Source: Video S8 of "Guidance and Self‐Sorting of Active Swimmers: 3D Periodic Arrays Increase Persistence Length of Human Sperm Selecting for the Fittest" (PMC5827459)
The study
The authors combine computer simulations and experiments to design a pump-free channel filled with regularly spaced pillars (10 µm diameter, channel 50 µm high). Raw human semen is loaded at the inlet, and they study how sperm of different shape and motility swim through the array.

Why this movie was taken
It looks at sperm with abnormal morphology, described as large head and bent neck, inside the array. Unstained, live bright-field view from above, single panel; no fluorescent marker. The regular rows of ringed discs are the pillars. Two white circles, fixed in position, mark the regions of interest; which circle holds which defect is not stated. Pillar spacing is not stated for this movie; by the scale bar it looks close to 30 × 26 µm. Recorded at about 10 frames per second; printed clock 0 to 10 s. Scale bar 20 µm.

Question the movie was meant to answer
How do sperm with abnormal morphology move and behave among the pillars?

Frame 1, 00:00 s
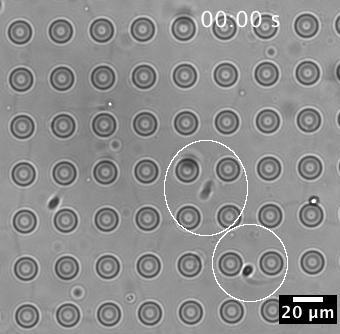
These are human sperm in raw semen, free to swim among pillars in a shallow channel. A normal sperm carries its DNA in a flat oval head about 4–5 µm long, powers itself with the mitochondria of the midpiece, and swims by dynein-driven bending waves along a roughly 50 µm flagellum. At this scale viscosity dominates, so a sperm moves only while it beats, and its path depends on the symmetry of the beat and the alignment of head and tail. In other work, human sperm with the tail joined to the head at an angle turn differently from aligned cells when following walls (PMC7299960); a large head should in principle add drag. The pillars test this: a straight swimmer should pass along the open lanes, whereas a turning one should keep meeting posts.

At the start, one circled sperm lies in the open space between four pillars, its long, blurred head region suggesting defocus or movement during the exposure. The other has a compact, dark head close beside a pillar, and its faint flagellum hooks sharply sideways within about 8 µm of the head, so it is already a bent-neck candidate. Defocus enlarges heads, so I cannot judge size. A third probable sperm head lies outside the circles. Motility cannot be judged from one frame.

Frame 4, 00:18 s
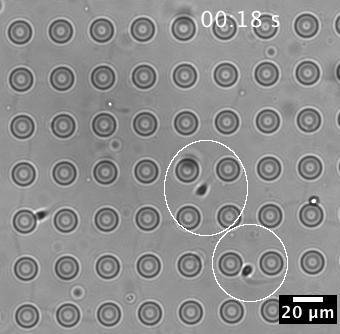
The three sperm now show different kinds of motility over about 0.3 s, the printed clock counting seconds and sixtieths. The uncircled sperm is progressive: its head advances roughly 12 µm on a slightly zigzag path, turning as it goes, and meets a pillar. That is about 39 µm/s, so its flagellum must be propelling it effectively.

The upper circled sperm swings its head several micrometres from side to side and reverses its tilt, yet stays between the same four pillars. Its flagellum is therefore probably beating, with the force turning the head more than advancing it. When the head comes to rest in focus, a very faint flagellum leaves it along its own axis, so a bent neck is not evident here; an asymmetric or poorly propagated beat, or a caught tail, could also do this. Its head now looks compact, so the earlier elongation came from tilt, defocus or motion blur.

The lower circled sperm barely shifts beside its pillar; it may be weakly motile, immotile or stuck. Neither defect can be assigned yet.

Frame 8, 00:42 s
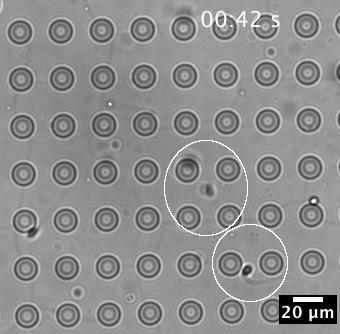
The uncircled sperm now uses the pillar as a guide. Over 0.4 s its head skirts about 75° of the post, travelling roughly 13 µm at about 32 µm/s. It slows to below 20 µm/s after contact, then speeds up again, so the post deflects the cell without stopping it. In other work, human sperm follow channel walls and gather in corners (PMC7299960); a wide-sweeping tail may hold the head against the post here, though the cell's own turning beat could add to it.

The upper circled sperm swings its head right, back left and right again over about 5–6 µm, reversing its tilt, with almost no net progress. This repeated return supports an active flagellum whose work goes into yawing or rolling the head. Tethering or a strongly asymmetric beat is not excluded, and the sampling is too coarse to give a beat frequency.

The lower circled sperm does not visibly move, which favours an immotile or stuck cell.

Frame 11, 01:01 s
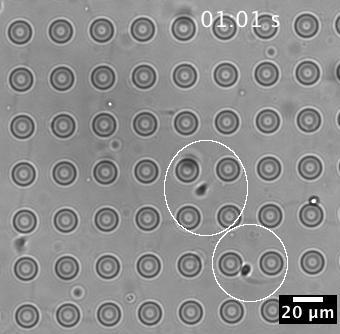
The progressive sperm now leaves the pillar it was following. Its head moves about 11 µm in 0.3 s, near 36 µm/s, while the gap to the post widens, so contact only redirected the cell and did not capture it. In other work, sperm leave the outside of a channel corner over a range of angles (PMC4448824); a small round post, curving away quickly, probably lets this cell go in a similar way. Its head also blurs, which suggests rapid yaw or a change of depth within the 50 µm channel.

The upper circled sperm flips its head left and right by about 4–5 µm at every 0.1 s sample, and its tilt reverses with each flip. The flagellum is thus probably still working, but the motion turns the head without advancing the cell. The true beat may be faster than this sampling shows. The lower circled sperm's head leans about 1 µm closer to its pillar, while its tail holds its curve, so a beat is still not visible.

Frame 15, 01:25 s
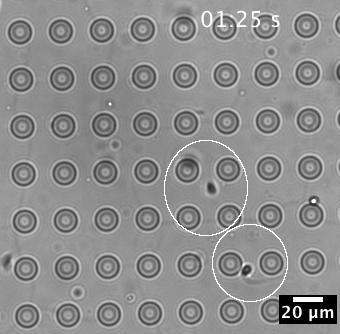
The progressive sperm meets a second pillar and passes it as it did the first. Its head covers about 15 µm in 0.4 s, or 38 µm/s, with no marked slowing. It closes on the post, skirts roughly 50° of its side, and begins to separate, blurring as it probably changes depth. Repeated brief deflection without capture suggests sustained flagellar thrust and contact too short to hold the cell.

The upper circled sperm remains within its four-pillar space. Its head smears into a double image, so it visited both ends of a swing within one exposure; it then appears more upright, to the left, and finally about 6 µm to the right. The left–right alternation at each 0.1 s sample has therefore broken down, so it was probably partly a sampling effect, and the real swing is faster. Flagellar work still yields no net progress, consistent with tethering or an asymmetric beat.

The lower sperm stays beside its pillar. The faint curved line near it, probably its flagellum, shows no clear beat, favouring an immotile or stuck cell.

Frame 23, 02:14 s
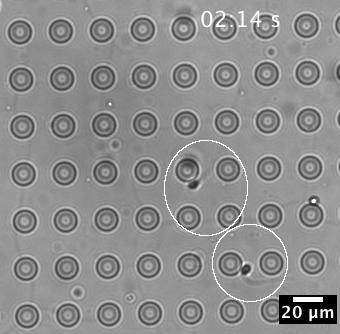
The upper circled sperm now swings against a neighbouring pillar. Its head shifts about 11 µm between 01:25 and 02:14, but this joins two opposite swing extremes: the middle of the swing moves only about 5 µm. The head first steps leftward by 2–5 µm a sample and smears double. In the last 0.3 s it blurs at the post's edge, returns to the open space and reaches the post again, crossing 6 µm within 0.1 s. A head fixed to the floor is now unlikely, although a caught tail is still possible. At the post a faint flagellum again trails nearly in line with the head, so a strong, poorly propelling beat fits better than an obvious bend at the neck.

The progressive sperm swims out of the field within about 0.3 s, after passing both posts without being trapped.

The lower circled sperm holds its place, and its probable flagellum keeps its curve. After 2.2 s without a visible beat, it is probably immotile, with adhesion to the pillar possible but unproven.

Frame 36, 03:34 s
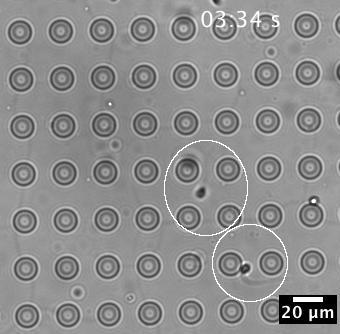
The upper circled sperm beats against the pillar's edge for about half a second, then drifts back into the space between the four posts. Its head swings about 6 µm away and returns to the post before it finally leaves, ending about 7 µm off after 1.33 s, a net speed near 5 µm/s against about 37 µm/s for the progressive cell. The earlier excursion was therefore not the start of passage along a lane, and the pillar did not hold the head. The head still changes tilt and smears, first at the post's edge and later in the open space, so brief rapid swings are superimposed on the slow drift. The flagellum is probably still delivering power, mostly as turning rather than thrust. In sharp frames the tail leaves the head along its axis, so a caught tail pulling the head back, or an asymmetric beat, explains this better than a visible neck bend.

The lower sperm's head shifts by about 1 µm toward its pillar late in the interval, while its probable flagellum keeps the same curve. That could be passive drift or a weak twitch, so the cell still appears essentially immotile.

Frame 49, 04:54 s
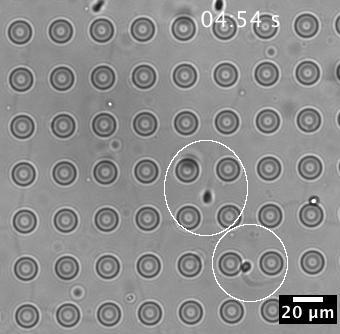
The upper circled sperm still turns more than it travels, and its swing is shrinking. Its head creeps about 4 µm deeper into the gap between the lower pillars in 1.33 s, near 3 µm/s. It smears once, then alternates between tilted and upright at neighbouring samples and edges slightly back; its sample-to-sample steps are now mostly 1–3 µm, against 4–6 µm in the first second. The flagellum is still working, now with smaller head swings and little thrust, without touching a pillar, so post contact is not needed to keep it slow. Its faint tail trails along the head's axis.

The lower circled sperm is not fully still: its head rocks back and forth by 1–2 µm and changes tilt beside the pillar, and its flagellum also begins to shift slightly. It is probably weakly motile, perhaps held at the post, although passive jostling could contribute. Its flagellum curves sharply away close to the head, so this cell remains the bent-neck candidate.

Two more sperm heads have edged into the field, one shifting side to side, neither advancing fast.

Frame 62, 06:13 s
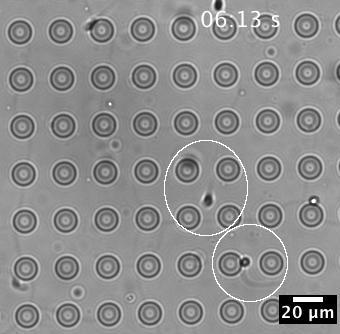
The lower circled sperm now shows the clearest sign that it is alive. Its head slides about 3 µm along the side of its pillar in 1.32 s, rocking by about 1 µm on the way, without leaving the post. The shift builds across the interval and the flagellum wavers more than before, so a weakly beating flagellum is more likely than passive jostling, and my early "immotile" reading looks wrong. The tail still turns sharply, but the turn now lies farther from the head, with a straighter stretch between. A bent neck stays plausible, yet part of this curve is probably a flexible bend of the flagellum and not a fixed kink at the neck.

The upper circled sperm advances only 2–3 µm while its head changes tilt and blurs. Its faint flagellum trails in line with the head, so a bent neck is unlikely here and an enlarged head or poor beat fits better, though defocus prevents measuring true head size.

For comparison, an uncircled sperm at the upper edge swings side to side yet nets about 14 µm, near 11 µm/s, reaching a pillar. Another sperm enters from the side and shifts back and forth beside a post.

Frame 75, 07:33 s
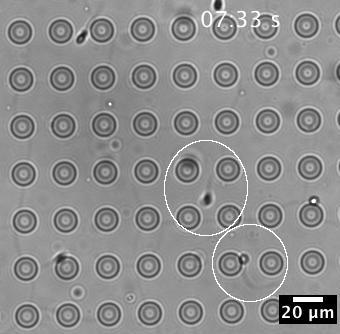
A progressive sperm near the side edge now shows how strong thrust carries a cell past the pillars. Its head rounds the underside of one post, crosses the lane and reaches the next, covering about 35 µm in 1.33 s, near 26 µm/s. It is slower at the first post (about 20 µm/s, then about 33), and it blurs while crossing, probably from a change of depth or fast head motion. Last interval's back-and-forth beside that post was thus not capture.

The upper circled sperm shifts only 1–2 µm, retreating slightly and changing tilt in open space. A faint probable flagellum still extends in line with the head, which again weakens the bent-neck reading.

The lower circled sperm creeps another 2 µm along its pillar, steadily enough to favour weak beating, although a slow drift is possible. Its tail stays curved, the turn opening and lying farther from the head.

The sperm at the upper edge advances head first about 9 µm past its pillar into the neighbouring gap, its tail trailing behind, so contact there was also temporary.

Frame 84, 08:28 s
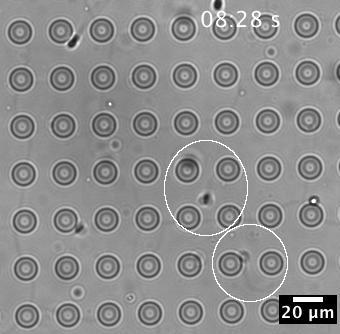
The lower circled sperm gives another hint of active movement. Apart from one brief flick, its head keeps its place beside the pillar for about 0.8 s; then within the last 0.1 s it shifts about 1 µm along the post, and both head and tail go pale and blurred. A sudden flagellar stroke tipping the cell or lifting it out of focus would explain this better than slow drift, although one sample cannot show which. The tail stays curved and wavers by up to 1 µm between samples.

The upper circled sperm makes almost no net progress in 0.92 s: its head rocks by 1–2 µm, changes tilt and finally smears. Its beat probably continues but turns the head more than it advances the cell.

The progressive sperm rounds the post it had reached, crosses the lane at about 35–40 µm/s, and meets the next. It stalls there for about 0.2 s, then slides roughly 30° around it. It nets about 23 µm, again without lasting capture.

The upper-edge sperm edges about 7 µm to a pillar's side.

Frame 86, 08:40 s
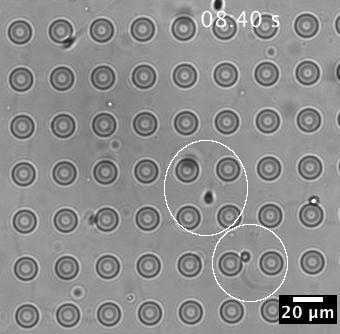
The progressive sperm breaks away from the post it was sliding around and crosses the lane to the next within 0.2 s. Its head smears as it leaves, then reaches the facing side of that post, about 10 µm on, near 50 µm/s. Most of the gain falls in the second 0.1 s, so strong thrust probably resumes once the head clears the wall, though head yaw could inflate so short a measurement.

The lower circled sperm's head returns to a sharp, round outline within 0.1 s of going pale, while keeping its new place beside the pillar to within about 1 µm. A fast roll or tip, driven by a weakly beating flagellum, fits better than drift, but a brief change of depth is possible. Its probable tail remains curved.

The upper circled sperm recovers from its smear, shifts only about 2 µm and changes tilt: still turning without travel. The upper-edge sperm slides about 3 µm beneath its pillar, its probable flagellum trailing behind.

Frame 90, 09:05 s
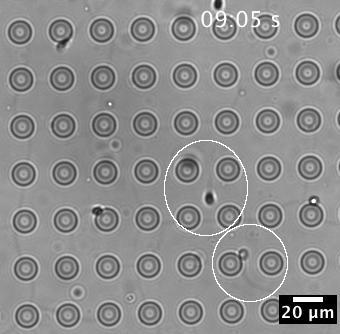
The progressive sperm's contact with the new post slows it, and the post now steers it. Over 0.42 s its head slides about 45° around the side, netting about 6 µm, or 14 µm/s, against 30–50 µm/s in the lane. It pauses for about 0.1 s and then resumes, so its thrust is probably partly directed into the wall rather than lost, and the slowdown alone does not show capture.

The lower circled sperm repeats its earlier behaviour: its head stays sharp and nearly still for about 0.2 s, then goes pale and moves roughly 2 µm along the pillar, remaining paler at the end. This recurrence strengthens the case for intermittent, weak beating that tips or lifts the head, although a passive depth change is still possible.

The upper circled sperm alternates between tilted and upright at neighbouring samples but nets only about 1 µm, so its probable beating still turns rather than advances it. The upper-edge sperm slides about 4–5 µm beneath its pillar, still in contact.

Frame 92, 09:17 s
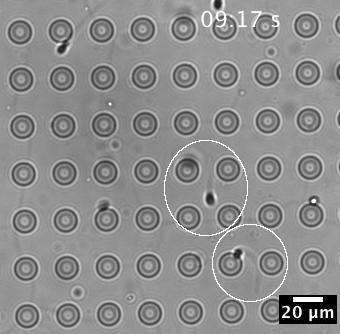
The lower circled sperm now gives its best evidence of a working flagellum. Over 0.2 s its head moves about 4 µm around the pillar's edge, mostly in the last 0.1 s, and changes from pale to dark and compact. The faint probable tail changes too: it first curved away below the head, and now arches sideways from the head before hooking sharply down the gap. A passive change of depth would not readily reshape the tail, so weak beating is more likely, and the hook keeps a bent neck plausible.

The upper circled sperm tilts about 1–2 µm aside and returns, with almost no net gain. Its probable flagellum still trails in line with the head, so misdirected thrust from a bent neck remains uncertain here.

The progressive sperm skirts another 35–40° of its post, slowly at first and then near 40 µm/s, blurring as it accelerates, so contact has not held it. The upper-edge sperm's head edges 2 µm out from its pillar, with its tail trailing past the post.

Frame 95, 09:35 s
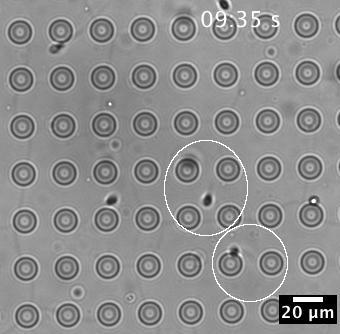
The progressive sperm now breaks away from its post. For about 0.1 s its head barely moves, blurred and then almost ring-like at the pillar edge, perhaps because it is rolling or changing depth. It then moves off at roughly 30 µm/s as the gap to the post widens by 3–4 µm. As before, wall contact delayed and redirected this cell, and its thrust carries it away.

The lower circled sperm moves a further 2–3 µm around its pillar in 0.3 s, spread over all three steps rather than in one jump, with its head alternating between dark and pale. Weak beating that both rolls and pushes the head along the wall fits. It never leaves the post, unlike the progressive cell, so its thrust is probably feeble or misdirected. Its tail comes and goes with the head: the arch running down the gap is visible in the middle of the interval and faint at the end, so the whole cell probably rolls or changes depth.

The upper circled sperm shifts about 2 µm and reverses its tilt, again turning without travelling. The upper-edge sperm swings its head about 4 µm beneath its pillar within the last 0.1 s.

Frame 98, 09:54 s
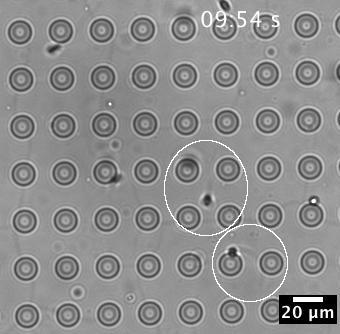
The progressive sperm again turns flagellar power into travel: its head covers about 15 µm in 0.32 s, near 46 µm/s, from open fluid to the edge of the next post. It swings sideways by about 4–5 µm midway and pales before touching, so the head probably yaws or rolls while changing depth. Whether this contact holds it cannot yet be seen.

The lower circled sperm shifts only about 1–1.5 µm along its pillar, mostly in the first 0.1 s, then keeps a dark, compact head in place. Its probable tail reappears, arching away from the head and down the gap, so its earlier fading was probably defocus. Weak beating and a bent neck remain plausible, but adhesion is not excluded.

The upper circled sperm changes tilt with under 1 µm of net movement, its probable flagellum still roughly in line with the head. Ten seconds thus separate both circled cells from effective swimmers without settling which defect each carries. The upper-edge sperm retilts and edges 2–3 µm away from its pillar.

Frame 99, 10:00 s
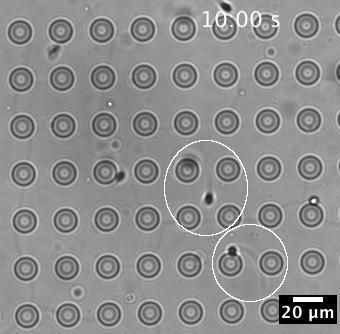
The progressive sperm is probably being steered by its newest post rather than stopped by it. In 0.1 s its head shifts about 3–4 µm, near 35 µm/s, around roughly 15° of the pillar's side, changing from a stretched, pale outline to a dark, compact one. Its flagellum is therefore probably still driving it while the head rolls or changes depth. The recording ends before departure, so this last contact cannot be called capture or escape.

The upper circled sperm shifts only 1–2 µm in open space, no more than its usual rocking. The lower circled sperm keeps its head position and tail arch, so its weak beating appears intermittent, and adhesion remains possible. The upper-edge sperm's head tips more upright about 1–2 µm farther from its pillar.

Across the movie, both circled cells probably beat yet travel little: the upper mainly turns between posts, while the lower stays at one. Their tails differ: the upper cell's leaves along the head's axis, whereas the lower cell's starts hooked beside the head. The lower is therefore the likelier bent neck and the upper, by elimination, the likelier large head, but head size itself cannot be confirmed.

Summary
Human sperm travel only while dynein-driven flagellar beating produces well-directed thrust, and here similar pillars gave cells different outcomes (the clock counts seconds and sixtieths). From 00:00 to about 01:45, one uncircled sperm swam at about 31–39 µm/s, was briefly deflected by two posts and left the field. Another entered at about 05:37, crossed lanes at roughly 30–50 µm/s, slowed against successive posts and repeatedly broke away; it was beside a post at 10:00.

The upper circled sperm swung and retilted its head, beat against a pillar around 02:14, drifted back by 03:34, and netted only about 5 µm in ten seconds. Its head steps fell from about 5 µm per 0.1 s before 02:20 to about 1.4 µm after 04:35. The lower circled sperm, at first apparently immotile, crept about 105° around one post without leaving it. About 45° of that came after 09:05. Its hooked tail opened slowly, wavered more with time and flipped over at 09:17, so it was beating weakly and intermittently.

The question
The movie answers this partly. Both circled sperm move but travel poorly: one mainly turns in the space between posts (00:00–10:00, touching a post around 02:14), and the other slides slowly around a single post (06:13, 09:05, 10:00). Progressive sperm touch posts and leave them (00:42–01:01, 09:17–09:35), so contact alone does not explain poor passage.

The tails suggest which defect is where. The lower cell's flagellum hooks sharply beside the head at the start, which favours the bent neck; the hook later opens, so some of it is flexible flagellar bending. The upper cell's faint flagellum lies within about 5° of the head axis in most frames where it is visible, so a bent neck is unlikely and, by elimination, it is probably the large-headed cell. Defocus prevents confirmation: its outline is not clearly larger than the other heads. Adhesion or a caught tail is not excluded, and the uncircled sperm were not confirmed as normal.

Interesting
1. The lower sperm rounds its post in one overall direction, from almost no movement before 02:14 to about 8 µm/s after 09:05. Meanwhile the turn in its tail moves from about 8 to 20 µm from the head. A weak, curved flagellum may press the head against the wall, so that it crawls without escaping. I am fairly sure of the motion and unsure of the cause. High-speed imaging with non-stick pillar coatings would separate beating from adhesion.

2. The progressive sperm slows to about 15 µm/s against a post (08:40–09:05), then speeds up on leaving. Thrust may point into the wall while the head rolls or yaws. Confidence is moderate, from few contacts. Tracking head and tail in three dimensions around pillars of different diameter would test this.

3. The upper sperm's head swing shrinks more than threefold and its position settles, netting only about 1 µm after 06:13. The smears and double images also fade, so this is probably not only a sampling effect. Its beat may be weakening or turning out of the image plane, or its tail may be caught; confidence is low. Faster imaging at several depths, then gentle flow to reveal a tether, could decide.

